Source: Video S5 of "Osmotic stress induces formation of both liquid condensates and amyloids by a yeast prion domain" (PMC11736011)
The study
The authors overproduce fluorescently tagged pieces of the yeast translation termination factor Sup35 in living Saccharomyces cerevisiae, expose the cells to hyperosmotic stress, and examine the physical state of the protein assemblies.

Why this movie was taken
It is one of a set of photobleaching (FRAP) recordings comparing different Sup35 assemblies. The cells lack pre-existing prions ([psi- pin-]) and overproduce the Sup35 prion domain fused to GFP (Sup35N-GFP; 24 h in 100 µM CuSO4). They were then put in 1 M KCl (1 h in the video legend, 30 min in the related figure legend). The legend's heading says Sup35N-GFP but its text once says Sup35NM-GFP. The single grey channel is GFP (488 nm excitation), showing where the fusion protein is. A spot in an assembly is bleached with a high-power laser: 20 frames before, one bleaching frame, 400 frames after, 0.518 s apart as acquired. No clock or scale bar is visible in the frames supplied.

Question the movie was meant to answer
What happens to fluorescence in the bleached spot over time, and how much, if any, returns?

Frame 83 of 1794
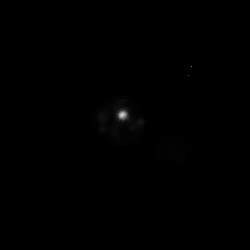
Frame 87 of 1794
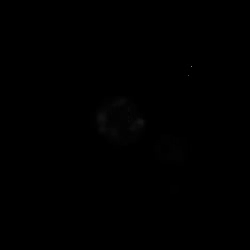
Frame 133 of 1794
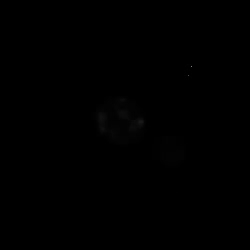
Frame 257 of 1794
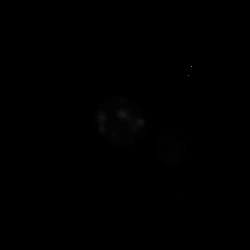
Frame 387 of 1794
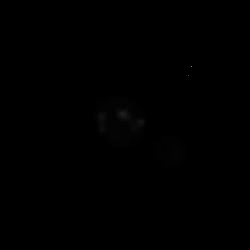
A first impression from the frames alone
Supply is depleted unevenly: the near-edge crescent fades while side patches persist for tens of seconds. Seen: just after the bleach a faint crescent and small spot lie along the cell edge nearest the assembly. They become hard to detect by about frames 373-452, while the side patches remain visible. Established: a freely diffusing protein the size of a GFP fusion normally mixes across a yeast cytoplasm within seconds, so one well-mixed pool should dim evenly. Inference: the surviving protein is not one well-mixed pool. Severe osmotic compression may slow diffusion, the side patches may hold bound protein, or a partition may separate regions. Slow recovery could then reflect transport or release from donors, not stiffness of the assembly. The near edge may also have been partly exposed to the bleaching beam, and faint values are distorted by compression.

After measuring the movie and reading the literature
Droplet nearest a bleached neighbour dims first
In two of two salt-stressed yeast cells checked, after one glowing protein droplet was bleached the nearest remaining droplet dimmed fastest while most others dimmed slowly, but whether slow travel, droplet size or stray laser light causes this is untested.

What is untested comes first. No movie bleaches plain cytoplasm or free GFP in salt, so slow transport is not directly measured, and only two condensate cells could be examined. Within the main cell, loss does not follow distance: across six patches the rank correlation of distance with fade time is -0.03, and brightness does better at 0.77 (p = 0.07).

The observation itself holds. The crescent beside the bleached assembly was steady for 10 s before the bleach, then kept only 46% of its signal by 35-45 s, while four of the five other patches kept 79-92%. The fifth, a dim far spot that was unsteady before the bleach, kept 61%. The side patches do not simply persist; they drain more slowly. Synthetic movies with equal decay, at compression bracketing the real file, never took the near patch below 83% in 8 of 8 runs. Much harsher compression could distort such dim values.

The loss looks like a transfer. The cell's total fell to 0.42 at the bleach and then stayed level. Outside the assembly it lost 2780 units while the assembly gained 3075.

In the Sup35NM movie S3 the nearest droplet again drained first, 13 s against 62 and 83 s. The amyloid movie is not a clean negative: its bright aggregates stay, but a dim rim near the bleach dips.

The reader's inference that the protein outside is not one well-mixed pool with a single rate is supported in both cells. Why is open. A tracer model with one slow mobility predicts the near-patch excess (0.34 versus 0.41 seen in S5; 0.17 versus 0.14 in S3), so a partition is not needed. Yet it misses individual patches. Beam clipping is visible on the crescent's inner side, which lost 32% at once, and may explain much of the speed. Patch-specific release is also possible.

The paper seems to show this cell in Fig. 4C and plots only the bleached spot in Fig. 4D. It normalises to the spot alone and suggests early gelation for slow Sup35N recovery. Correcting for lost pool raises recovery from 0.29 to 0.66 here and from 0.67 to 0.92 in S3. The gap narrows but remains, so gelation is not refuted, and two cells cannot speak for the paper's 17 and 18.

That dilute-phase diffusion and bleached fraction limit FRAP is known. What remains is a small donor-by-donor example and a caution about normalisation.

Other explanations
(1) Beam halo plus local mixing: the beam bleaches part of the near patch, in or out of focus, which then mixes with its lit part. For: the assembly-side part fell 32% at once and later partly refilled (3.3 to 5.0); S3 near droplet 0.93 at once. Against: crescent core at 0.93, far patches also drain. Not testable without z-stacks. About 25% as main cause of the near-patch speed; likely a contributor.
(2) Patch-specific exchange, dim or small patches faster whatever the distance. For: bottom spot at 22 px fades early; brightness ranks with tau (0.77, p = 0.07, n = 6); brightness rule beats distance in S5 with all patches. Against: left lower and right lower have the crescent's brightness (9.9-10.1 versus 9.3) but tau 111-182 s; in S3 brightness explains little more than a common rate (0.054 versus 0.057), and the nearest, at 87, lies between 73 and 100. About 18%.
(3) Wall or membrane partition: no direct evidence; not needed by the tracer model but not excluded. About 3%.
(4) Codec or low signal: 0 of 8 phantoms at matched quality reproduced it (lowest near 0.83), S3 is bright. About 3%.
(5) Crescent drifting out of focus: flat before the bleach, static in place; only a 10 s baseline. About 1%.
(6) Acquisition bleaching: neighbour cell in S5 flat on average (noisy, 0.94-1.08); S3 control cell loses 8%, corrected for in checks. Not enough.

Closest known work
Nearest opened: PMC13645380 (passages): theory of whole-condensate FRAP in which dilute-phase diffusion can limit exchange and the bleached fraction lowers the plateau. Same principle; left as new is only a donor-by-donor example in cells, in two cells.
PMC9758202 (passages opened): full FRAP does not identify the mechanism; half-bleach mixing within one droplet, not between droplets.
PMC3835318 (passages opened): Hog1-GFP diffusion strongly reduced in yeast at 400-800 mM NaCl; no condensates.
PMC10526957 (passages opened): measures bleached and unbleached halves of energy-depleted yeast; diffuse NM-GFP mixes within about 6 s, full-length Sup35 condensates do not recover. Different stress, no donor patches.
PMC11921396 (passages opened): Sup35 overexpression; FRAP limited by small assemblies.
Not opened: PMC3557157 (quantitative FLIP, abstract), PMC4446327 (FRAP normalisation, opening only).

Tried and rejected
Rejected or weakened: codec as sole cause (0 of 8 quality-matched phantoms; a check shows it would matter at crf 36-42); acquisition bleaching; crescent drift; one well-mixed pool with one rate (worse in both movies). My own simple distance rule was rejected for S5. Partition: unnecessary, not excluded. S4 rim dip: too dim to use either way. "Five to ten times faster" was dropped from the headline because it depends on the fit. Absolute diffusion constants dropped: no pixel size supplied. Dataset S2: not available.

